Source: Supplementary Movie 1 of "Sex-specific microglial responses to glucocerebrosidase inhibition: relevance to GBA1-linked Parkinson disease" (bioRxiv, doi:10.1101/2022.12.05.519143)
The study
The authors film living primary microglia from adult male or female mice, cultured on a layer of neuron-enriched mouse cortical cells, and measure cell shape and movement. They compare the sexes and test a pro-inflammatory stimulus (LPS) and CBE, an inhibitor of the enzyme glucocerebrosidase.

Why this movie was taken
It illustrates the image-analysis method. Microglia come from CX3CR1+/GFP mice and express GFP (green); the underlying cells are from wild-type mice and carry no GFP. Five panels, left to right, show the same field: bright-field; bright-field with GFP; GFP alone; segmentation (binarized, black objects); and "Analyze particles" outlines, with red object numbers in some frames. Labels at right list the measurements: area, solidity (area divided by convex area), center of mass and Feret angle. Objects under 130 µm² are excluded as debris. The methods give ×20 magnification and one picture every 5 min for 2 h; no clock is printed, and this file's exact timing is unsure. The scale bar length, sex and any treatment are not stated for this movie.

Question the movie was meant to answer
Can the shape and movement of individual microglia be followed over time by segmenting their GFP signal?

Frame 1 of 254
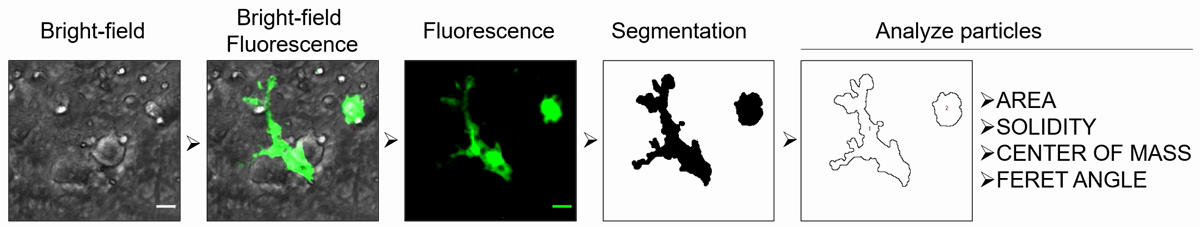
Microglia are the brain's resident macrophages, and here adult microglia live on a layer of neuron-enriched cortical cells. GFP made from the CX3CR1 locus marks only the microglia, because the wild-type cells beneath carry no reporter, so the signal traces microglial cytoplasm against a crowded layer that bright-field alone barely resolves. In brain tissue, microglia survey their surroundings by extending and retracting actin-driven processes while the cell body stays largely in place; in culture they can also crawl. The movie tests whether outlining the GFP signal can capture both behaviours: area and solidity report spreading and branching, center of mass reports displacement, and Feret angle reports reorientation of the long axis.

Two microglia start in contrasting states. One is polarized and branched: a broad, GFP-rich region, probably containing the cell body, sends out a long process with blunt, lobed endings and a shorter side arm, leaving deep concavities that should give low solidity. It lies against a rounded, GFP-negative cell, though contact cannot be confirmed. The other is compact, bright and almost without processes, so its solidity should be high. That shape could mean a retracted, weakly spread or reactive cell; a single frame cannot say which, nor whether either cell is moving.

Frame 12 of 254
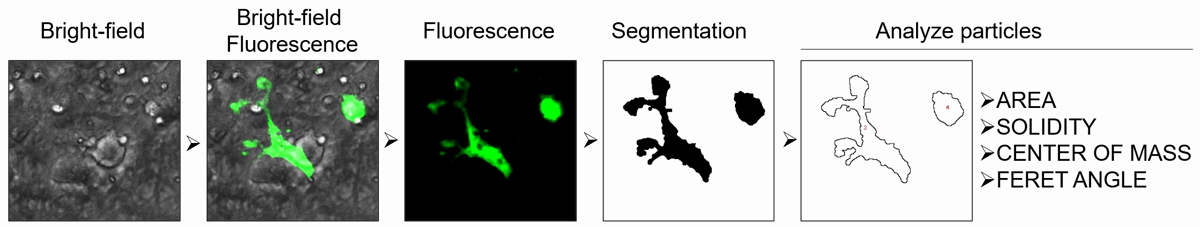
The branched microglia is remodelling its processes while its body begins to shift inside the cell. The far tip beside the rounded cell has hardly moved, but the brightest GFP region, probably the soma, has stretched toward the base of the long process, its core advancing by about a third of the scale bar. Nearby GFP-dark spots, perhaps vacuoles, shifted the same way, and a spur against the rounded cell has withdrawn.

The far arms have been rebuilt. One lobe of the long process now reaches farther out on a narrower stalk, and the small finger near it is gone. On the side arm, a short bud appears to have grown into a broad, curved process as the neighbouring thin branch shortened, although the arms cannot be matched with certainty across this gap.

Simultaneous growth and withdrawal is what surveillance looks like in brain tissue. Here it probably reflects local actin assembly at some tips and disassembly or contraction at others, with cytoplasm redistributed between them. The thinning of the main shaft fits that, but could also be partly a threshold effect.

The compact microglia stays in place and only smooths its knobbly edge, so it is ruffling at most, not extending processes.

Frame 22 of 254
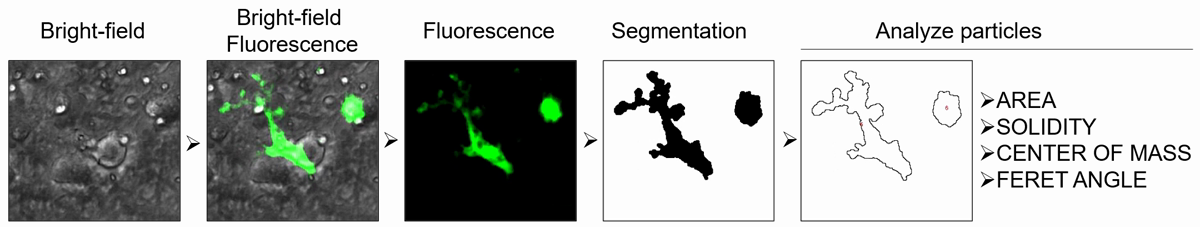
The branched microglia is shifting its protrusive activity toward the far end of its long process and pulling back the side arm nearer its body. The curved arm that seemed to have grown earlier has shrunk to short stubs, so it was a transient probe rather than a lasting branch. Meanwhile the terminal lobe has become a narrower, knobbly set of branches, the neighbouring arm reaches farther and carries a new twig, and a tiny stub on the opposite side of the shaft has swollen into a broad lobe.

The distal GFP is dim and patchy, suggesting that these processes are thin and hold little cytoplasm; the segmentation makes them look more solid than they are. Local actin assembly probably drives the new tips. The body's far tip stays put, while its edge facing the rounded cell bulges slightly, so this is still exploration without clear crawling.

The compact microglia changes only its edge contour, keeping its position and unbranched shape.

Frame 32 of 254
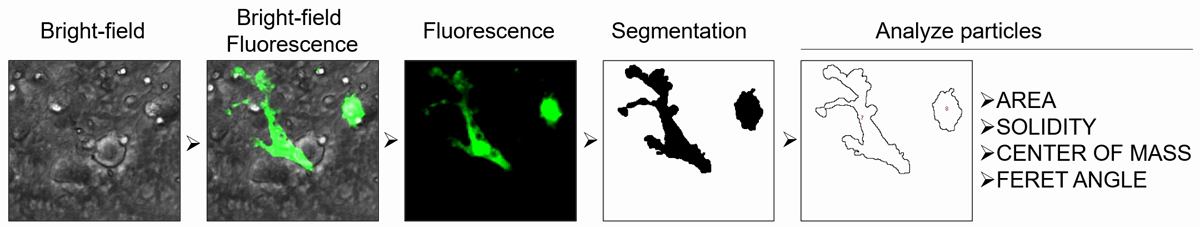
The branched microglia is sliding its cell body toward its outermost branches, which it is also extending. The brightest GFP region, probably the soma, has moved about half the scale-bar length toward the base of the long process. GFP-dark spots and a small refractile granule beside them, perhaps vacuoles or phagosomes, moved the same way by nearly as much. Body contents therefore travelled together, which points to the body translocating rather than cytoplasm alone flowing forward. Actomyosin contraction behind the soma is a likely motor, but nothing here reports it. The narrow far tip has pulled back only slightly, so the body is moving ahead of its rear, and the bulge toward the rounded cell has flattened.

The terminal cluster has pushed outward and filled in as two broad lobes, one reaching well to the side, whereas the neighbouring arm has thinned, lost its twig and is joined to its tip by only a faint neck. The lobe across the shaft has shrunk, so its earlier swelling was brief. Near the body, the withdrawn side arm has grown again as a thick stub, suggesting that this site can still protrude.

The compact microglia is slightly longer and more ragged but remains in place, without processes.

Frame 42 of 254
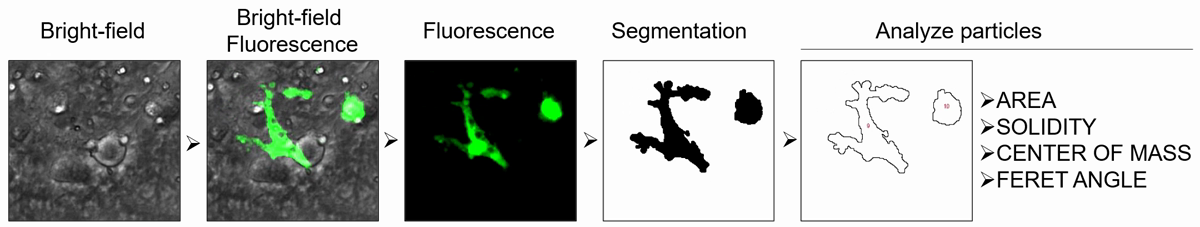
The branched microglia has switched its protrusion from its outermost branches to two other sites. The broad terminal lobes have withdrawn to two short stubs, and the neighbouring thin arm has pulled back to a blunt stump. A thick, knobbly branch now reaches from the upper shaft toward the compact microglia, perhaps grown from the lobe across the shaft or a redirected terminal lobe. The side arm near the body has lengthened and sprouted twigs.

This reciprocal change probably reflects retracting arms returning cytoplasm and membrane while local actin assembly drives new ones. The new branch's faint GFP neck suggests a thin connection that segmentation makes thicker. Its direction could be chance; nothing here shows attraction.

The brightest region, probably the soma, has crept slightly farther toward the long process and not slipped back, so its earlier advance was kept. It now lies about one scale-bar length from where it began. Over this interval the outline's center of mass moved the opposite way, by about half a scale bar, because the outermost branches were lost. Center of mass therefore follows the branches here, not the cell body. The compact microglia is rounder and smoother but stays put.

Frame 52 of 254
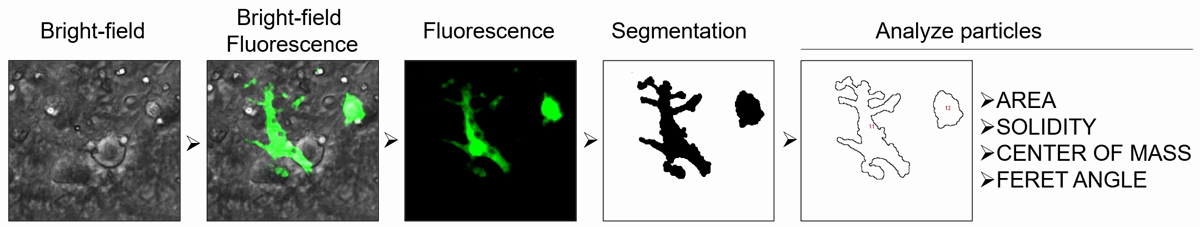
The branched microglia is splitting its protrusion among more, thinner processes. The thick branch that reached toward the compact cell has given way to two shorter arms, one rising from lower on the shaft. Whether the branch split, or withdrew while new arms grew, cannot be told at this spacing. Its retreat weakens any idea of directed growth toward the neighbour. One terminal stub has grown into a long, lobed branch and the arm below it has lengthened, while the side arm near the body has thinned and lost its twigs.

A new lobe has also emerged beneath the body on a very narrow neck, where there was only a small bump. The upper shaft is thicker, so cytoplasm withdrawn from the broad branch probably returned there and supplied new, actin-driven tips.

The brightest region, probably the soma, has stopped advancing and holds its new position, and the far tip is only slightly broader and longer: reach is redistributed while the body rests. The outline's solidity is nearly unchanged (about 0.47 to 0.48), so this measure misses the switch from a few thick branches to several thin ones. The compact microglia has narrowed and formed a blunt corner, still without true processes.

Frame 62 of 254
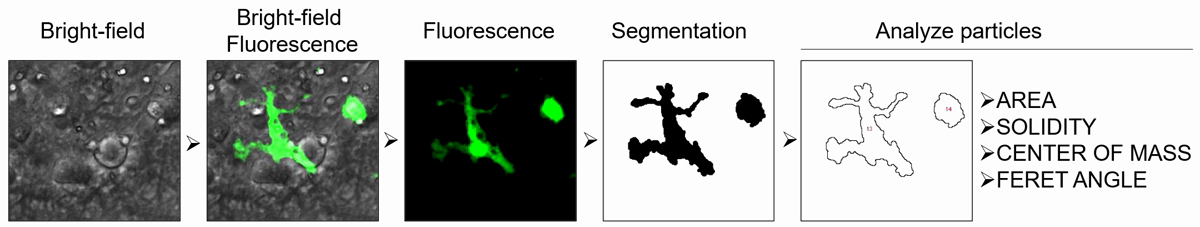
The branched microglia is moving its protrusive activity back toward the body, concentrating it in fewer, longer arms. The thin side arm near the body has become a thick process ending in a broad, knobbly lobe, while the lobe beneath the body has shrunk to a stub. The neighbouring loss and gain suggest that cytoplasm and membrane passed from one to the other, although the two could have changed independently. The new lobe's dim GFP points to a thin, spread sheet, probably driven by branched actin at its edge.

On the long process, the lobed terminal branch has retracted to a stub as the arm below it lengthened. Across the shaft, the shorter arm has been withdrawn, and the longer one remains as a kinked, thinner process with a swollen tip. It has outlasted its neighbour, so branch lifetimes differ within one cell.

The body's far tip has pushed out only slightly, so anchored exploration still fits better than crawling. The compact microglia has rounded up again, losing its blunt corner, without moving.

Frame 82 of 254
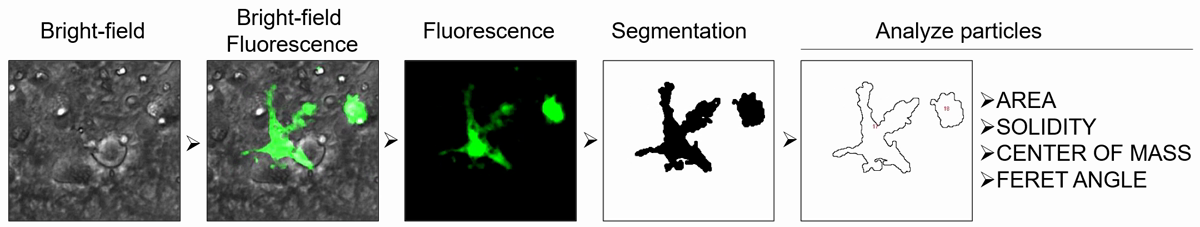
The branched microglia is putting its protrusion into one large new arm while stripping down its other branches. This arm began as a short hook on the lower shaft, close to where a shorter arm had been withdrawn, then became a broad, lobed process with a GFP-rich tip. The kinked arm higher up was still present when the hook appeared and is now gone, so the new arm did not simply replace it after its loss, although the two may have merged.

The opposite upper arm has also withdrawn. The side arm's terminal lobe broke into patchy pieces before the arm collapsed to a thin spike, as expected of a thin sheet being retracted. Cytoplasm was probably drawn back through the body and into the new arm behind actin-driven growth. Patchy lobes have spread again beneath the body.

The new arm points toward the compact microglia, which has grown a small bud on its near side, but a gap remains and attraction is unproven. Both bodies stay anchored.

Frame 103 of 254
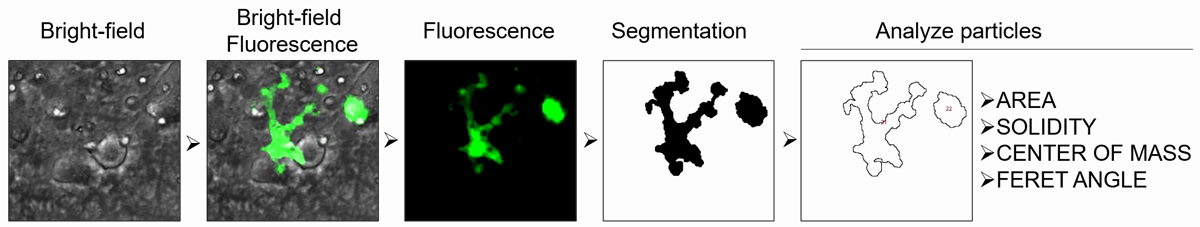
The branched microglia is drawing in the processes around its body while rebuilding the far end of its long process. A slender arm with a GFP-rich tip sprouted sideways near that end, then shrank to a small hook as the terminal region thickened and pushed outward in a bent, lobed branch. Such a brief excursion fits a probing process, with its cytoplasm probably reused in the neighbouring growth.

The large arm toward the compact microglia first spread at its tip, then thinned into a beaded process with a terminal bulb on a faint neck. Its tip has shifted to one side of that cell without visible contact, and the compact cell's bud has disappeared, so mutual attraction gains no support.

The side arm is now a stub, and the lobes beneath the body vanished before a single rounded knob appeared there. The body's far tip has retracted steadily, perhaps through actomyosin contraction, but its brightest region stays put: the cell's outline is shifting toward the long process without convincing crawling.

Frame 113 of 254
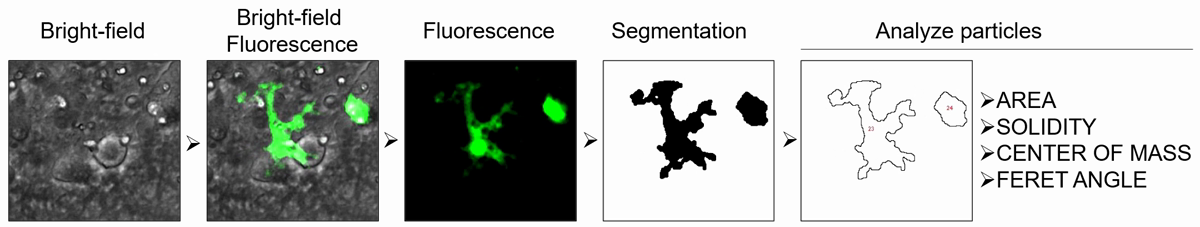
The branched microglia is withdrawing its reach toward the compact cell while probing in other directions. The large arm has lost its terminal bulb and faint neck and is now a shorter, thicker process with a small forked tip. No GFP-positive fragment remains where the bulb was, so retraction is more likely than pinching off. The gap to the compact cell has widened, which further weakens the idea of attraction.

At the end of the long process, the bent branch has become a broad, flattened cap. Its dim GFP suggests a thin, spread sheet. The small hook beside it has lengthened again into a stalk with a swollen tip. This stalk passes over a refractile, GFP-negative object, perhaps debris or a dying cell, whose bright part shifted and changed shape in the same interval. The process may therefore be touching or moving it, although overlap in projection does not prove contact.

Around the body, the rounded knob has given way to a narrow finger and a stub, and the edge beside the rounded cell has split into short projections. Actin is probably assembling at several sites at once. The brightest region, probably the cell body, stays anchored; the compact microglia only becomes more angular.

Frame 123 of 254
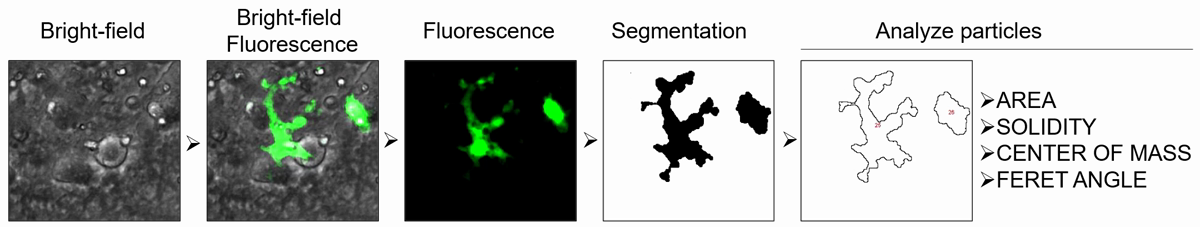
The branched microglia is thinning its side probe and reshaping the end of its long process. The object numbers advance by only one pair, so this is probably a single picture interval, about 5 min if the stated timing applies. The stalk that had re-lengthened near that end has lost its swollen tip and shrunk to a thread with a small hook, so its second excursion was also brief. The flattened cap has become a narrower, bent branch with patchy GFP, as if a thin sheet were folding into fingers; local actin disassembly and contraction probably contribute.

The arm toward the compact microglia has stopped withdrawing. Its reach is nearly unchanged, while GFP has gathered in a swelling midway along it, suggesting cytoplasm moving within the arm, in a direction this interval cannot show.

Around the body, projections beside the rounded cell have shortened as a stub on the opposite side grew. The brightest region remains anchored. The compact microglia has pushed out a thin, dim lobe on the side away from the arm, and its outlined area has grown by about a fifth. It can therefore spread a sheet, probably an actin-driven lamella, rather than only ruffle its edge, though it still makes no branch.

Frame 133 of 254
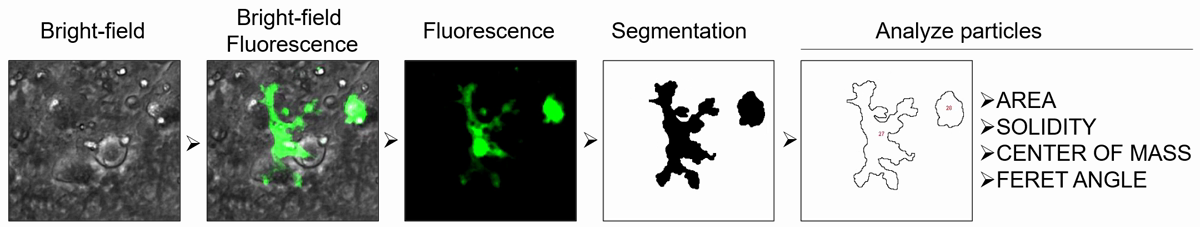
The branched microglia is shifting its reach from the end of its long process to the opposite end of the cell. The object numbers again advance by one pair, so this remodelling probably took one picture interval. The bent terminal branch has withdrawn to a blunt, lobed end and the thread beside it has shortened to a spike. Beneath the body, meanwhile, the narrow-necked finger has thickened and a neighbouring stub has grown into a second broad process. Both are dim in GFP except near their tips, suggesting thin sheets or stalks, probably pushed out by local actin assembly.

A small lobe has also appeared on the upper shaft, on a faint neck. It could be a new bud or a remnant of the bent branch folding inward.

The arm toward the compact microglia keeps its reach and broadens at its tip, while the stub beside the body is gone. The brightest region, probably the cell body, stays put, so growth at this end need not mean crawling. The compact microglia has rounded up again.

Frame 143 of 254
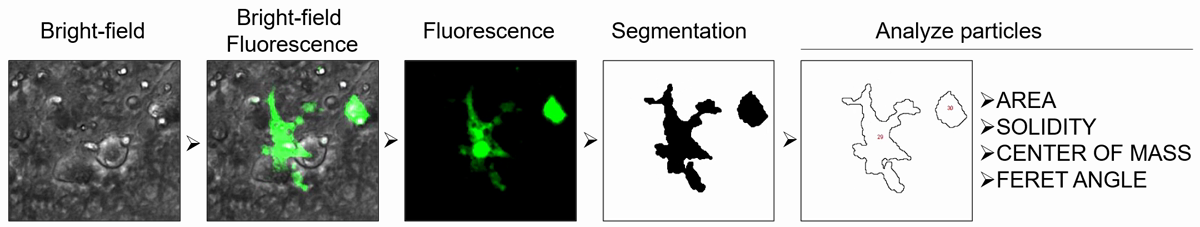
The branched microglia is choosing between the two processes it had just pushed out beneath its body: one has withdrawn to a blunt base, while the other has extended farther and gained a short spur pointing back toward the body. Object numbers advance by one pair, so this selection probably took one picture interval. The survivor's GFP is patchy and its neck narrow, so cytoplasm probably reaches it through a thin stalk as actin assembles at its tip. A broad stub has also re-formed on the body's flank opposite the rounded cell, where an earlier one was lost.

The long process has narrowed to a slender tip as its lobes withdrew, and the small lobe on the upper shaft is gone, so it was short-lived whatever its origin. The side spike there has lengthened again, a third excursion from about the same site. Its faint GFP lies over the same refractile object that the previous excursions crossed, so the object may be what keeps drawing protrusion to this spot.

The arm toward the compact microglia keeps its reach on a narrower neck. The brightest region, probably the cell body, stays anchored, and the compact microglia only becomes more pointed.

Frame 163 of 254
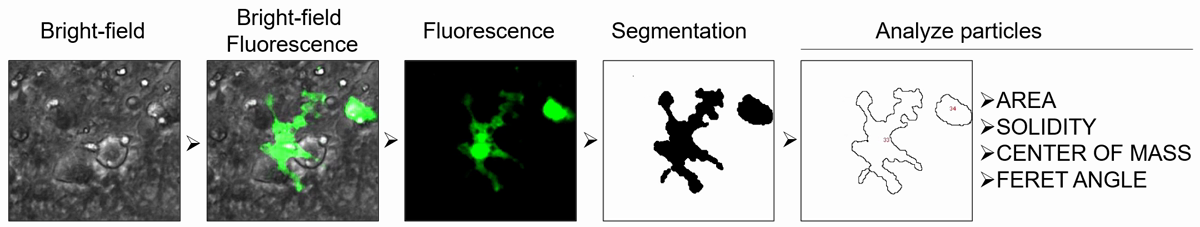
The branched microglia is sending its reach back toward the compact cell, re-extending an arm that had been pulling back. Object numbers advance by two pairs, so this probably spans two picture intervals. The arm first lengthened quickly, with a short side branch, then stopped advancing and spread into a lobed, forked head. Its dim, patchy GFP suggests thin processes, with actin assembly probably switching from elongation to branching. A gap remains, so renewed approach shows neither contact nor attraction.

The side spike on the long process has withdrawn, leaving a rounded knob on a narrow neck. Beneath the body, the lost process regrew as a thin spike that is now almost pinched off in the outline, probably where its neck is too faint to segment. Its neighbour shortened, then thickened and extended again. Beside the rounded cell, a projection has lengthened into a finger.

The brightest region stays anchored. The compact microglia has elongated away from the arm while its near edge holds, so it is spreading more than crawling; the field edge now clips it, making its area and center of mass unreliable.

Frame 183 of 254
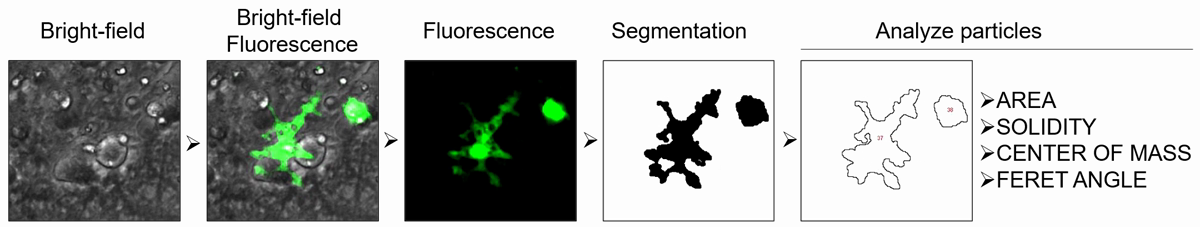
The branched microglia is moving its protrusion to the flank facing away from the rounded cell. Object numbers again advance by two pairs, so this is probably two picture intervals. In the first, the thin, nearly pinched-off spike beneath the body thickened into a stout process, supporting the view that it had stayed attached. In the second, it spread into patchy, dim lobes while the flank pushed out a long process and a hooked stub. The mask joins the lobes to this flank process around a gap, but the GFP there is too faint to show real contact.

The arm toward the compact cell briefly reached farther, then pulled back and lost its broad head, so this approach too ended without contact. The finger beside the rounded cell and the knob on the long process also shrank; their cytoplasm probably helped supply the new growth.

The brightest region stays anchored. The compact microglia has rounded up and withdrawn from the field edge, so its elongation was transient.

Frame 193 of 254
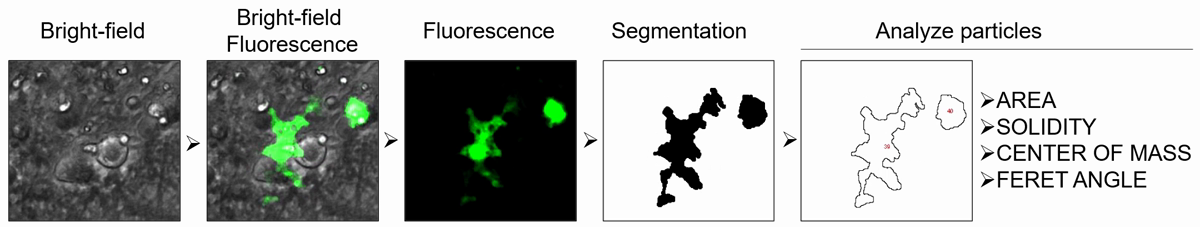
The branched microglia is trading its short-lived flank growth for a longer reach beneath the body. Object numbers advance by one pair, so this probably took one picture interval. The flank process and hooked stub have withdrawn into a blunt wedge, and the mask bridge to the lobes below is gone. Those two branches of the same cell may never have touched, or touched only briefly. The lobes have sorted into a stout process and a thin stalk ending in a distant bulb. GFP along the stalk is faint and broken, so it is probably very thin, with cytoplasm from the withdrawn flank perhaps feeding its actin-driven extension.

The long process has shortened and thickened as its slender end withdrew. The arm toward the compact cell has narrowed at its neck and put out a curved finger, slightly reducing the gap without contact.

The brightest region stays anchored, so any change in Feret angle or center of mass here mainly reflects branch turnover, not crawling. The compact microglia only becomes narrower and more ragged.

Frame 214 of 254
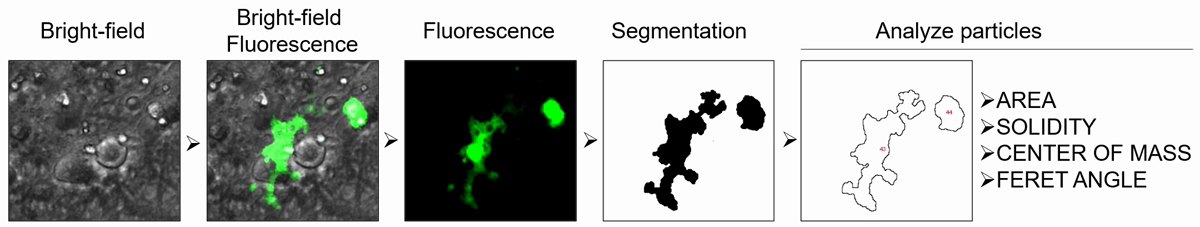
The branched microglia is consolidating the far-reaching process beneath its body while giving up the one beside it. Object numbers advance by two pairs, so this is probably two picture intervals. In the first, the faint stalk and distant bulb became one thick, curved process with continuous GFP, so cytoplasm probably filled a thin connection that was there all along. Its stout neighbour thinned at the same time, then shortened to a rounded stub. In the second interval the surviving process pushed out a side branch with a GFP-rich tip, suggesting a switch from extension to branching.

The long process has withdrawn to a blunt shoulder, and the projections beside the rounded cell have smoothed away. The arm toward the compact microglia first thickened at its neck, then became a dim, forked head on a narrow, faint neck, still without contact.

The brightest region stays anchored, and the compact microglia only changes contour. Their number order swaps midway, so following each cell requires matching by position, not by label.

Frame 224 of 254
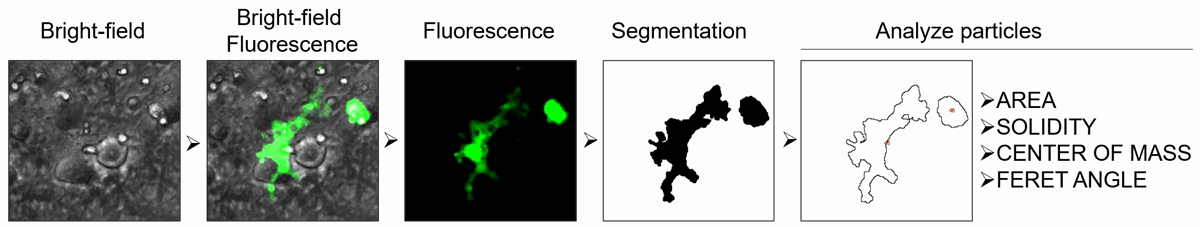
The branched microglia is drawing in the far-reaching process beneath its body and reinforcing the arm toward the compact cell. The process that had looked consolidated has lost its side branch and GFP-rich tip, and is now shorter and thinner, ending in a small knob. Thickening and branching therefore did not make it lasting. Its stubby neighbour, which had been withdrawing, now holds its length.

On the arm, the faint neck is now a broad stalk and the forked head has filled into a lobed one, while the swelling at its base has sharpened into a finger. GFP there is still dim and patchy, so the head is probably a thin sheet, with actin assembling at its edge and cytoplasm filling the neck behind it. The gap to the compact cell narrows slightly but remains.

Fine projections have appeared on the flank away from the rounded cell. The brightest region stays anchored, so reach is again redistributed without crawling. The compact microglia has become a smoother oval in place.

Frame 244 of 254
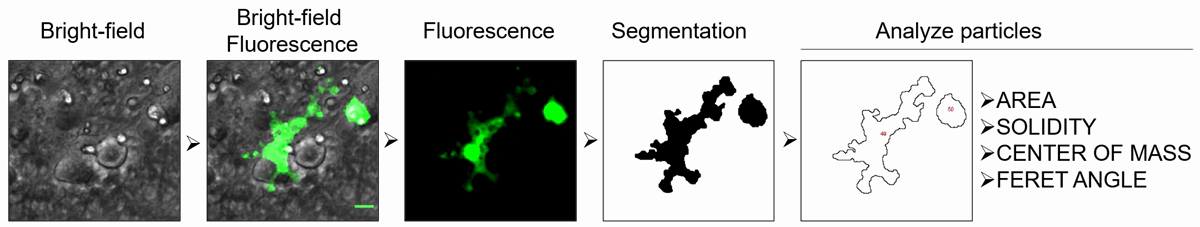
The branched microglia is sending its arm past the compact cell instead of onto it, while replacing the probes on its opposite flank. Object numbers advance by two pairs, so this is probably two picture intervals. In the first, the arm's head became a compact, two-lobed tip and the compact cell grew a blunt corner facing it, narrowing the gap. In the second, one lobe lengthened into a dim branch alongside that cell, the nearer lobe shrank to a finger and the corner rounded off. So even mutual approach gave no visible contact and did not last.

On the flank, the fine projections gave way to a stalked bulb, then to a longer, straighter process from nearby, probably as actin assembly shifted along the edge. The process beneath the body first thinned and became beaded, then shortened into a club, consistent with continued retraction and cytoplasm gathering at its tip.

The brightest region stays anchored, so the cell is again changing its reach without crawling.

